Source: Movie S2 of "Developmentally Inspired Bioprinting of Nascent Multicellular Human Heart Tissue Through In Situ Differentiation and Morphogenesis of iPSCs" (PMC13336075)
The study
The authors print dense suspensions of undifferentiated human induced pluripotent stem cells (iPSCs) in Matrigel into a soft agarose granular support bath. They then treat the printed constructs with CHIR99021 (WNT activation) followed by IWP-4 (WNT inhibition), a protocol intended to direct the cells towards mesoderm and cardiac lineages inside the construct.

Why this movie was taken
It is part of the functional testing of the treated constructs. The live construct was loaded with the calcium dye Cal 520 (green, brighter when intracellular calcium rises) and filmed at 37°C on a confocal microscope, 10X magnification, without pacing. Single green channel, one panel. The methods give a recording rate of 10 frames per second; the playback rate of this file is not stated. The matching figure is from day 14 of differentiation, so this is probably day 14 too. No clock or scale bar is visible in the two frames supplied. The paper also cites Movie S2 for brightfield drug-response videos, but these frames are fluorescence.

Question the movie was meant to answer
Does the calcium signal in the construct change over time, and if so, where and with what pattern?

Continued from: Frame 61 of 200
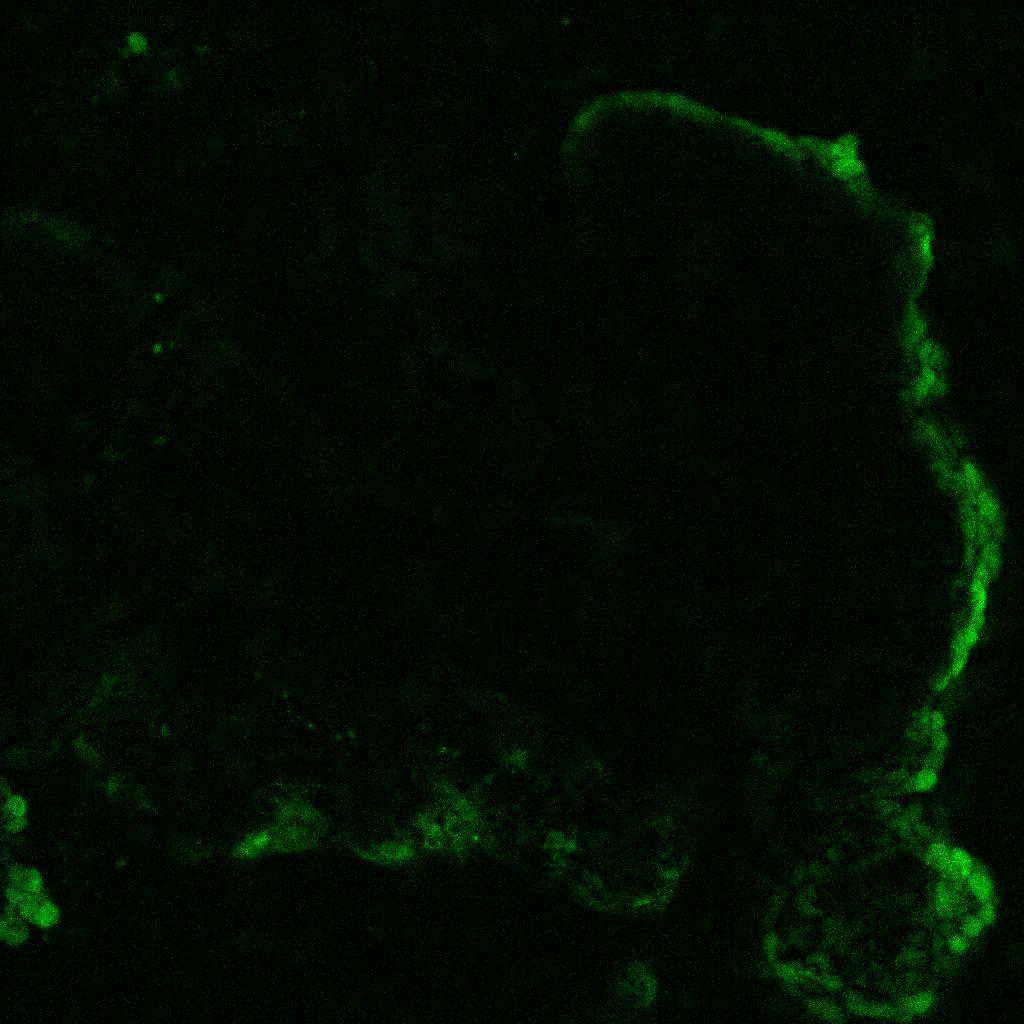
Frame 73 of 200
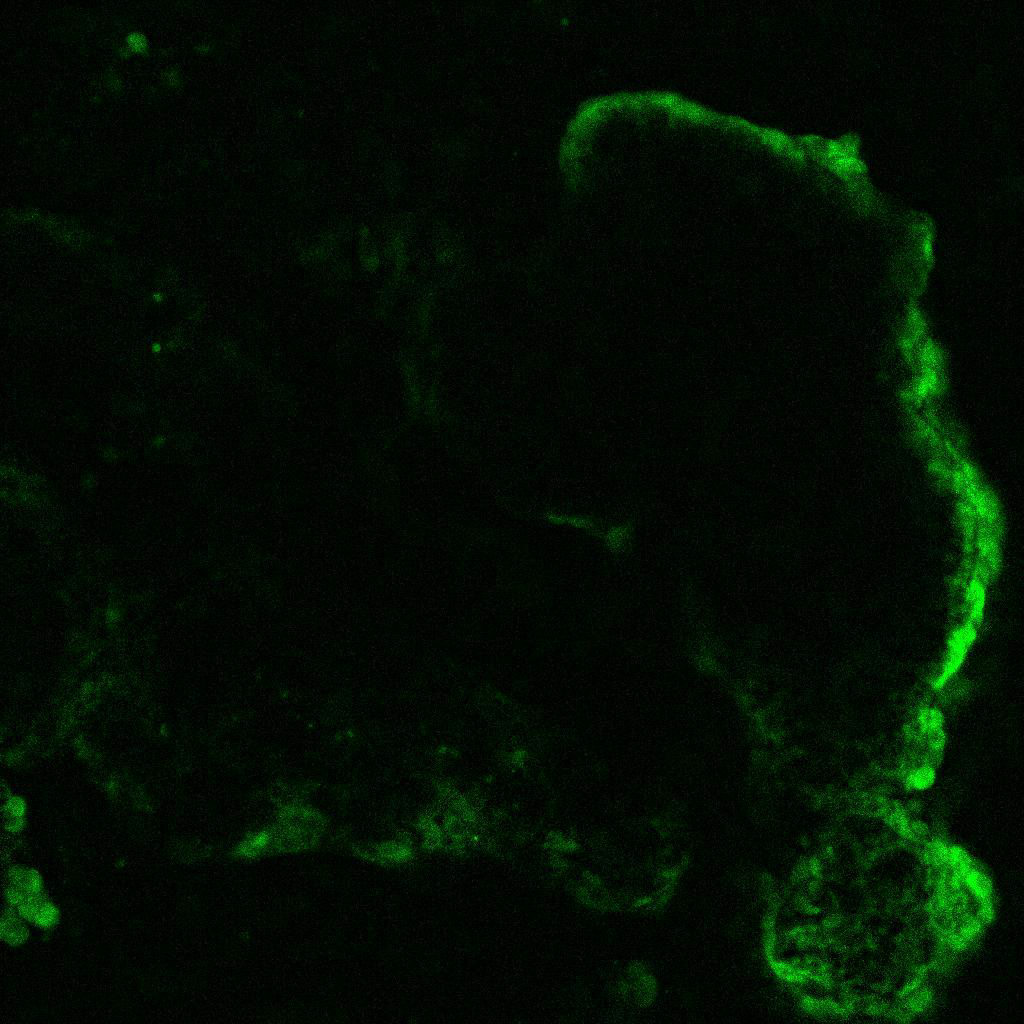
The wall and rounded structure complete their fourth recovery and fire a fifth unpaced transient. Calcium falls in both until about frame 67, flattens through frame 72, then is strongly raised everywhere along them by frame 73. Upstrokes are now about 16, 17, 17 and 16 frames apart, so the rhythm stays near 36 per minute if movie frames match the recording rate. The low, flat interval is when sarcoplasmic reticulum stores probably finish refilling and a pacemaker-like group depolarises towards threshold.

The inner strand, the band from the wall's base and the deeper patches are bright at the start of this beat too, though at frame 61 they had almost vanished while the wall stayed raised. They fade in place and lose signal sooner, so they probably clear calcium faster, or fall below detection sooner because they are thin or out of focus. At frame 73 the lower wall and rounded structure have only begun to be pulled along, although calcium is already at about three quarters of its usual peak.

The round profile above the cup-shaped end flashes at frame 70, while the wall is silent. The lower-border groups and round cells again stay out of the beat.

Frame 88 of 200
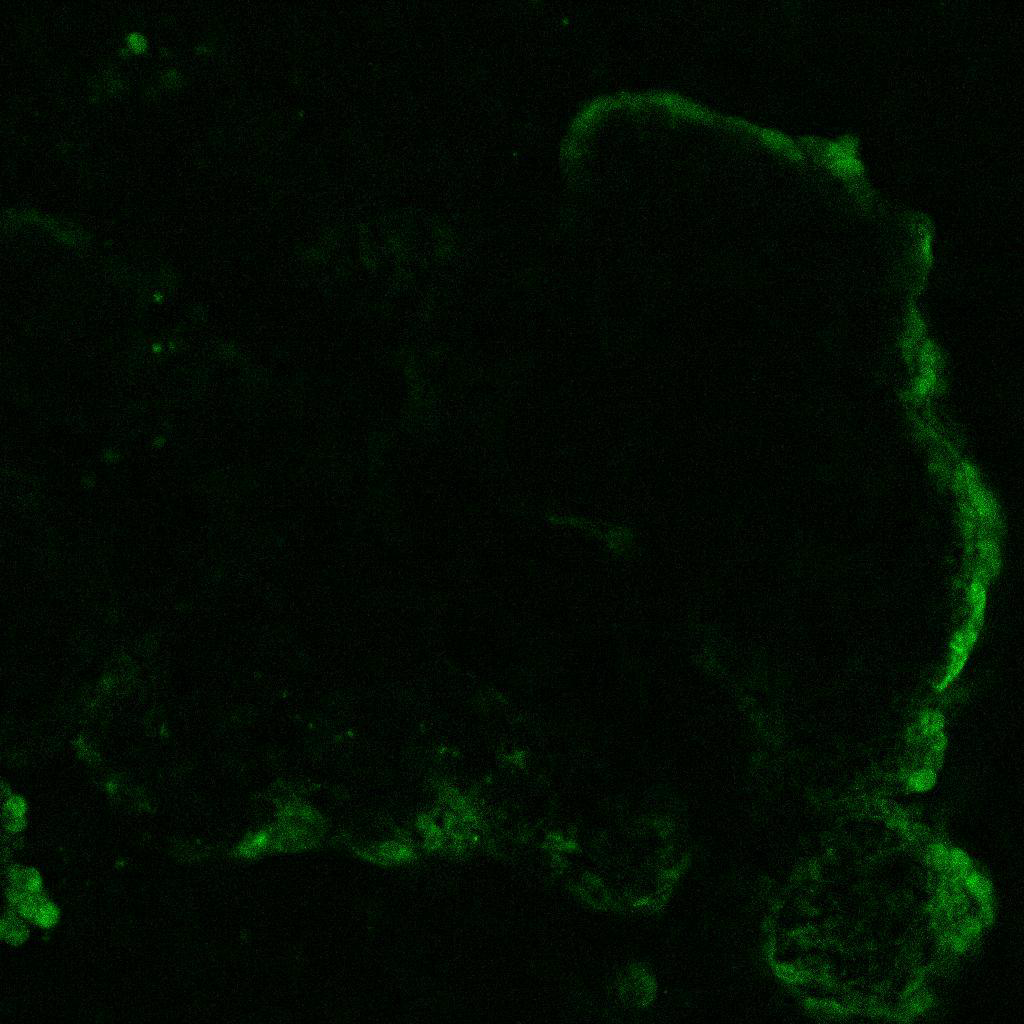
The wall and rounded structure clear their fifth transient and begin a sixth, caught before full height. Calcium stays high through frame 75, falls steeply by frame 78, then more slowly to a minimum near frame 87; by frame 88 it is raised again throughout both, to about a quarter of its usual rise. This upstroke comes about 15 to 16 frames after the fifth, keeping the rhythm near 37 per minute if movie frames match the recording rate. The fifth twitch is at full pull at frame 74 and over by about 76.

The order of events favours release before movement. At frame 88 calcium is already up along the wall, yet the lower wall and rounded structure are still in their resting position, as expected if calcium must bind troponin before force develops. The deeper patches are at about half of their rise, ahead of the wall, while the opposite-side band has hardly begun. That again suggests activation from the interior outwards, with the faintness of these cells as a caution.

The spindle-shaped cell flashes alone at frame 83 and stays faintly raised to 86, several frames before the wall, and the round profile above the cup flashes at 79 and 80. Neither is locked to the wall. The lower-border groups and round cells again do not join.

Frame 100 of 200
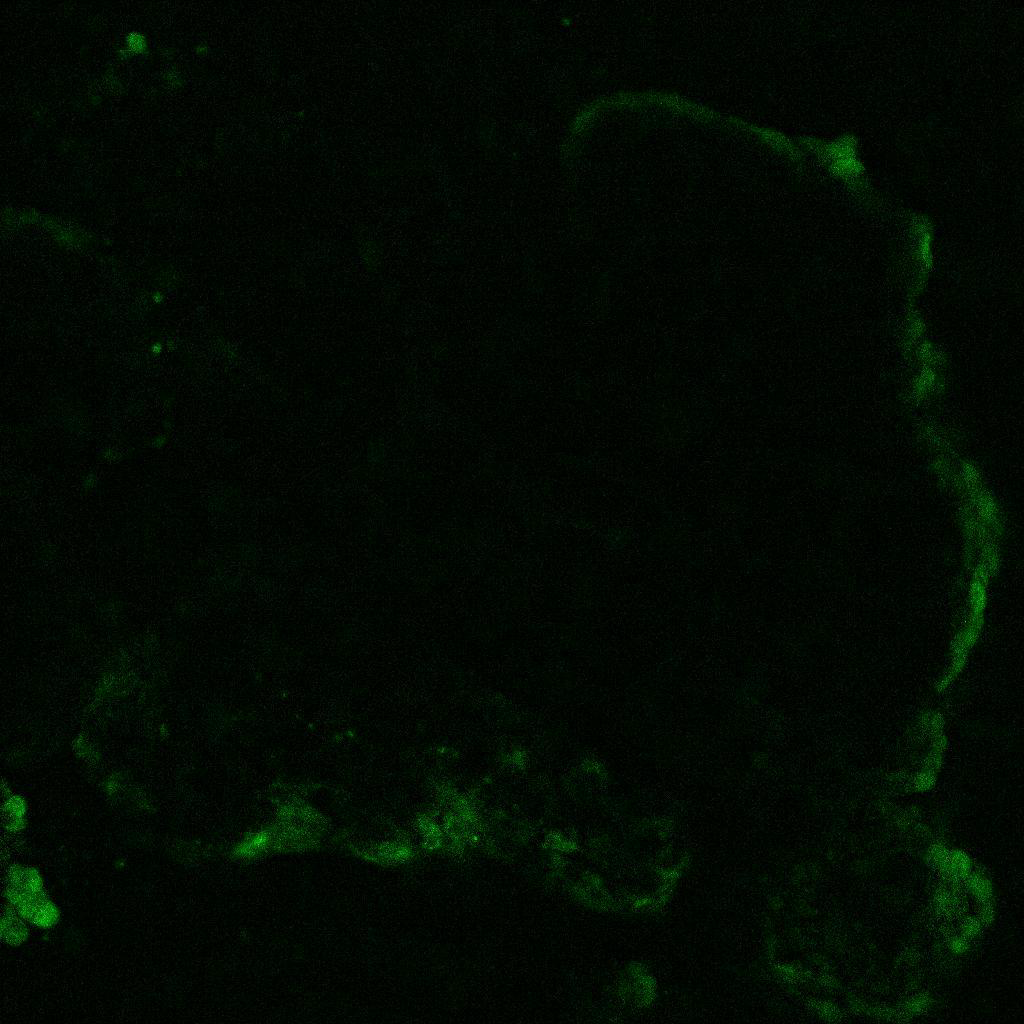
The wall and rounded structure complete their sixth release, then clear it together without a new rise. Calcium peaks at frame 89, one frame after the partial rise, falls steeply by frame 94 and then tapers to near resting level by frame 100. If movie frames match the recording rate, most recovery takes about 0.4 to 0.5 s, followed by a slow tail of at least 0.6 s. Pumping probably slows as cytosolic calcium falls, with dye unbinding possibly adding to the tail.

The lower wall and rounded structure are pulled along the wall at frames 89 and 90, and are back at rest by about 92 while wall calcium is still well raised, so a brief twitch rides on a longer calcium signal. The opposite-side band is bright at 89 and 90 and fades over the following frames, outlasting the twitch, so it is active tissue clearing calcium and not just tissue carried through focus. The inner strand peaks with the wall and fades faster.

The round profile above the cup-shaped end flashes at frames 90 and 100, its own 10-frame rhythm continuing across the wall's beat. The lower-border groups and round cells still do not join.

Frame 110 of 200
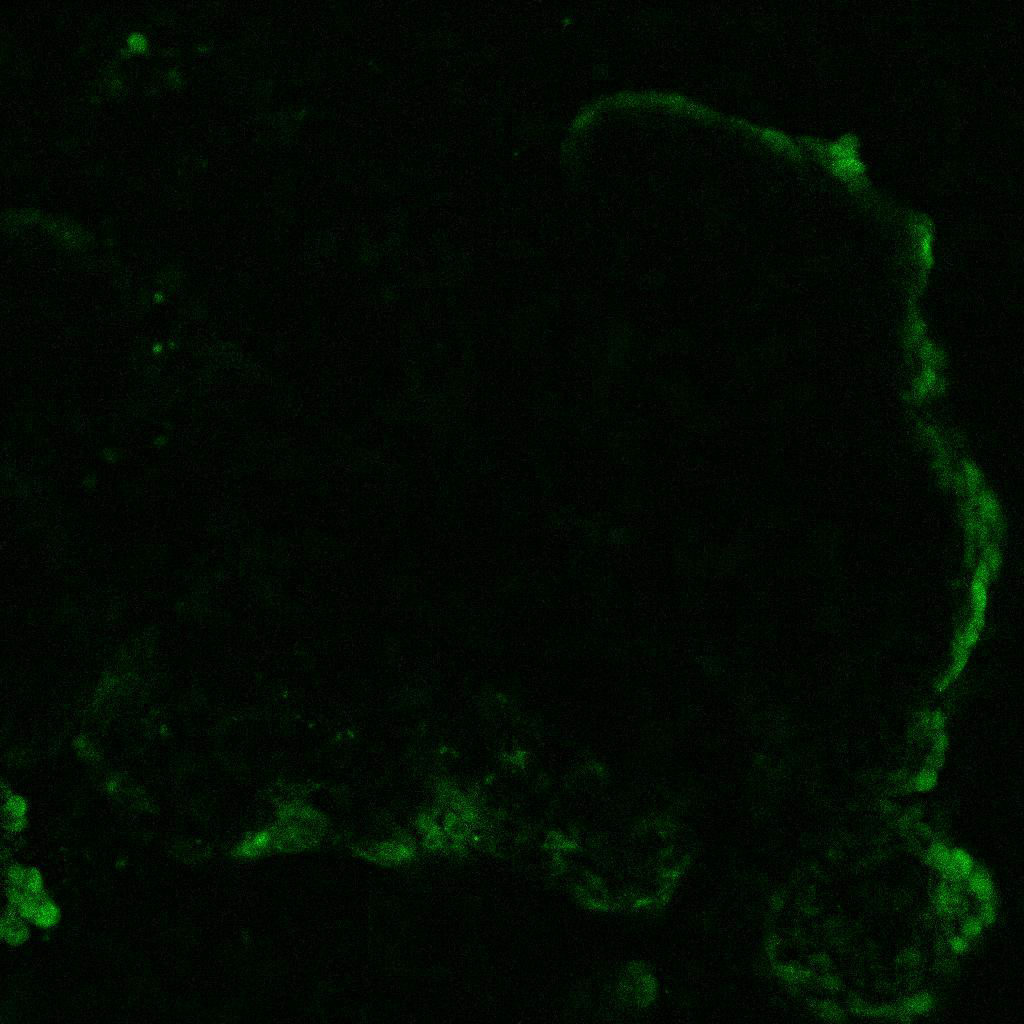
The wall and rounded structure fire a seventh unpaced transient and are partway through clearing it. Calcium bottoms out near frame 102, has just begun to rise in both at 103, peaks along their whole length at 104, then falls through frame 110, where it is still above the pre-beat level. This upstroke follows the sixth by about 15 frames, so the rhythm holds near 37 per minute if movie frames match the recording rate. Pacemaking, release and reuptake therefore remain sustained. The lower wall and rounded structure pull along the wall at frames 104 and 105 and return by about 107, with no movement at 103.

The basal band and inner strand flash at 104 and largely fade by 107, before the wall does. The opposite-side band brightens only at 104, with no sign of the early rise seen in the wall at 103, and then decays with it.

The round profile above the cup-shaped end flashes at frames 100 to 101 and again at 109 to 110, and is dark during the wall's beat simply because it is between its own transients. The cup itself stays in place while the wall moves, so passive displacement there is not supported.

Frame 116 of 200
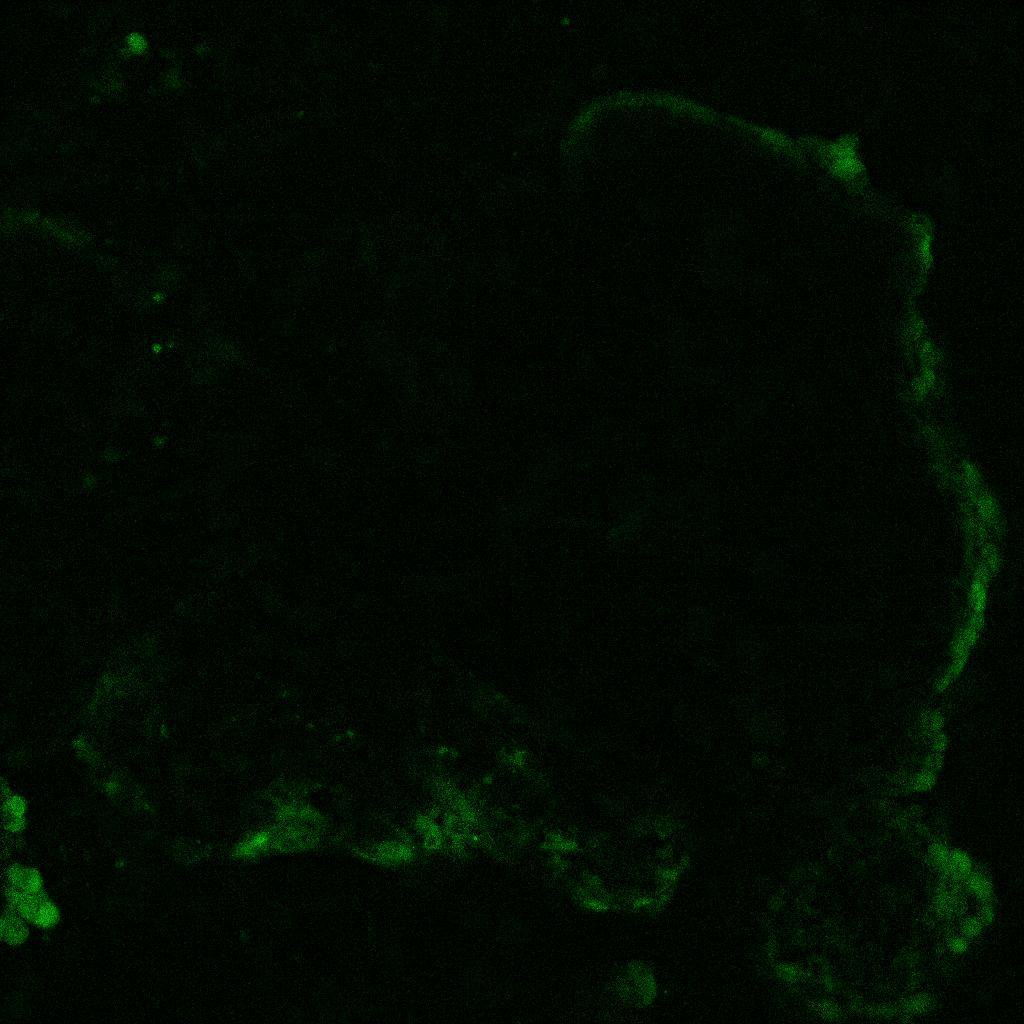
The wall and rounded structure are in the slow tail of their seventh recovery: calcium falls a little further in both from frame 110 to 116, with no new release. This comes 12 frames after the peak at frame 104, or about 1.2 s if movie frames match the recording rate, as late in the cycle as the low points before earlier beats. SERCA and the exchanger are probably removing the last of the released calcium while pacemaker-like cells drift towards threshold, though the dye shows neither stores nor voltage.

The lining of the rounded structure and the basal band sink further towards background, while the thicker cells on its outer side stay visible, so their residual signal probably reflects dye load and thickness, perhaps with slightly slower clearance. The lower-border groups and round cells hold steady, which argues against bleaching as the cause of the decline. Wall position is unchanged because the twitch ended several frames ago, leaving only calcium to recover.

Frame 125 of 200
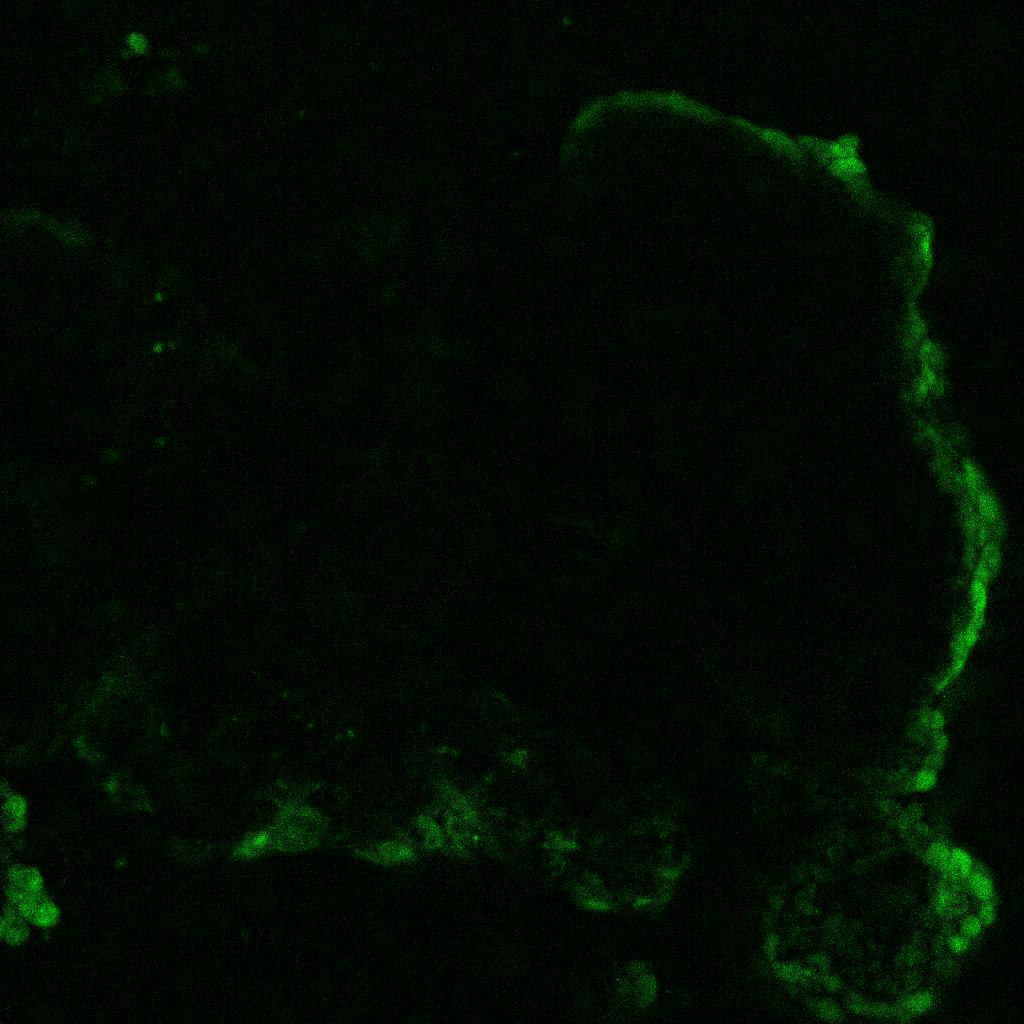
The wall and rounded structure fire an eighth unpaced transient, and reuptake is already well advanced. Cal 520 drifts to a minimum near frame 119, is partly raised at 120, peaks throughout both at 121, then falls at each step through 122, 123 and 125, staying above the pre-beat level. This upstroke comes about 16 to 17 frames after the seventh, so pacemaking holds near 37 per minute if movie frames match the recording rate. Peak comes within two frames of the minimum, about 0.2 s.

At frame 120 the wall is at a little over half of its rise while the deeper patches and inner strand are already near their peak and the opposite-side band is only about a third up, the order seen in earlier beats. The lower wall has barely moved at 120, is fully pulled along at 121 and is back by about 123, so the twitch follows release. The inner strand and basal band dim in place from 121 and nearly vanish by 125, which favours falling calcium in thin or out-of-focus cells over contraction out of the plane.

The round profile above the cup-shaped end flashes alone at frame 119, on its own cycle. The cup does not move or dim with the beat.

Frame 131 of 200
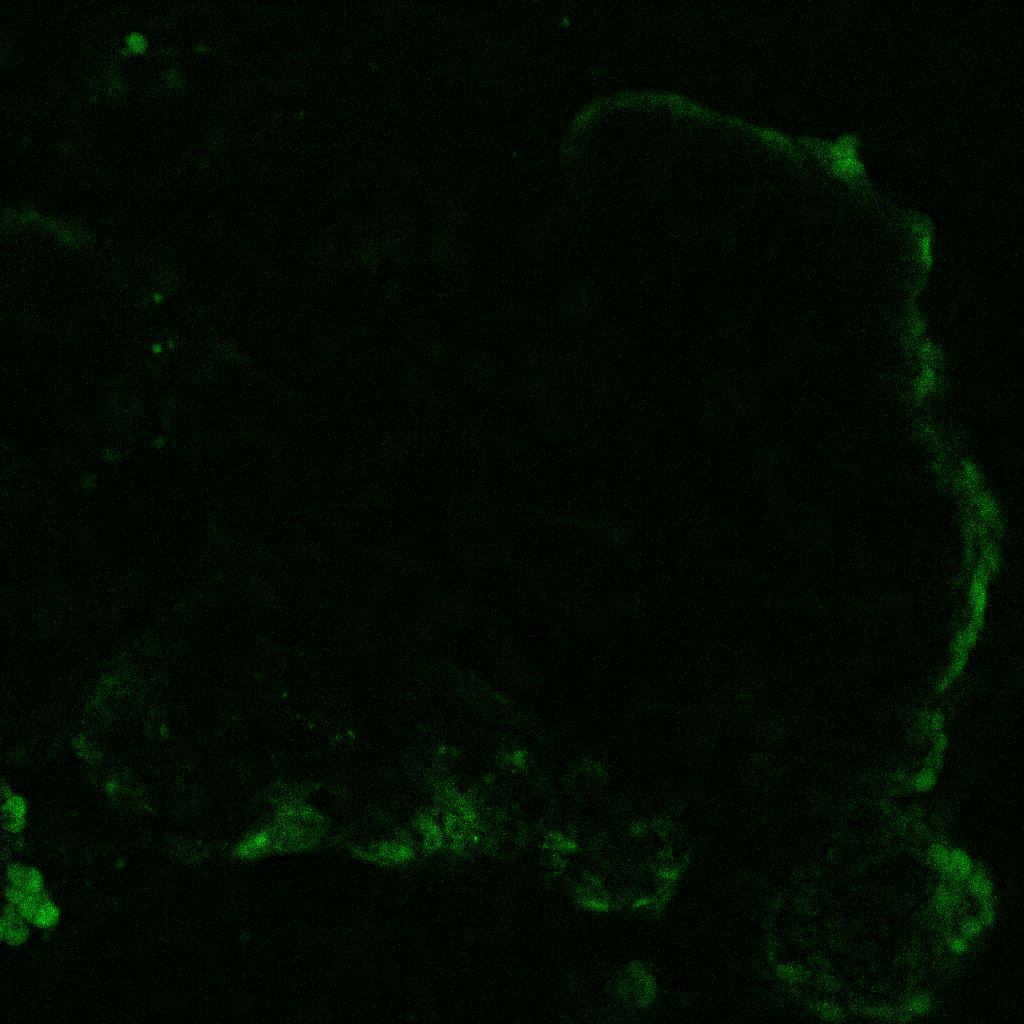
The wall and rounded structure are in the slow tail of their eighth recovery: calcium falls in both together from frame 125 to 131, with no new release. Frame 131 comes 10 frames after the peak at frame 121, about 1.0 s if movie frames match the recording rate, so clearance keeps the same pace as in earlier beats. SERCA and the exchanger are probably still lowering calcium, more slowly as less remains to pump.

The thin lining of the rounded structure and the basal band sink towards background without shifting, again fitting falling calcium rather than loss of focus. The round profile above the cup-shaped end flashes at frames 130 and 131, about 11 frames after its last transient and while the wall is still and nearly at rest. Its timing relative to the wall keeps changing from beat to beat, so it is probably a separately paced cell or tiny cluster and is not settling into focus as its neighbours relax. The lower-border groups otherwise stay steady.

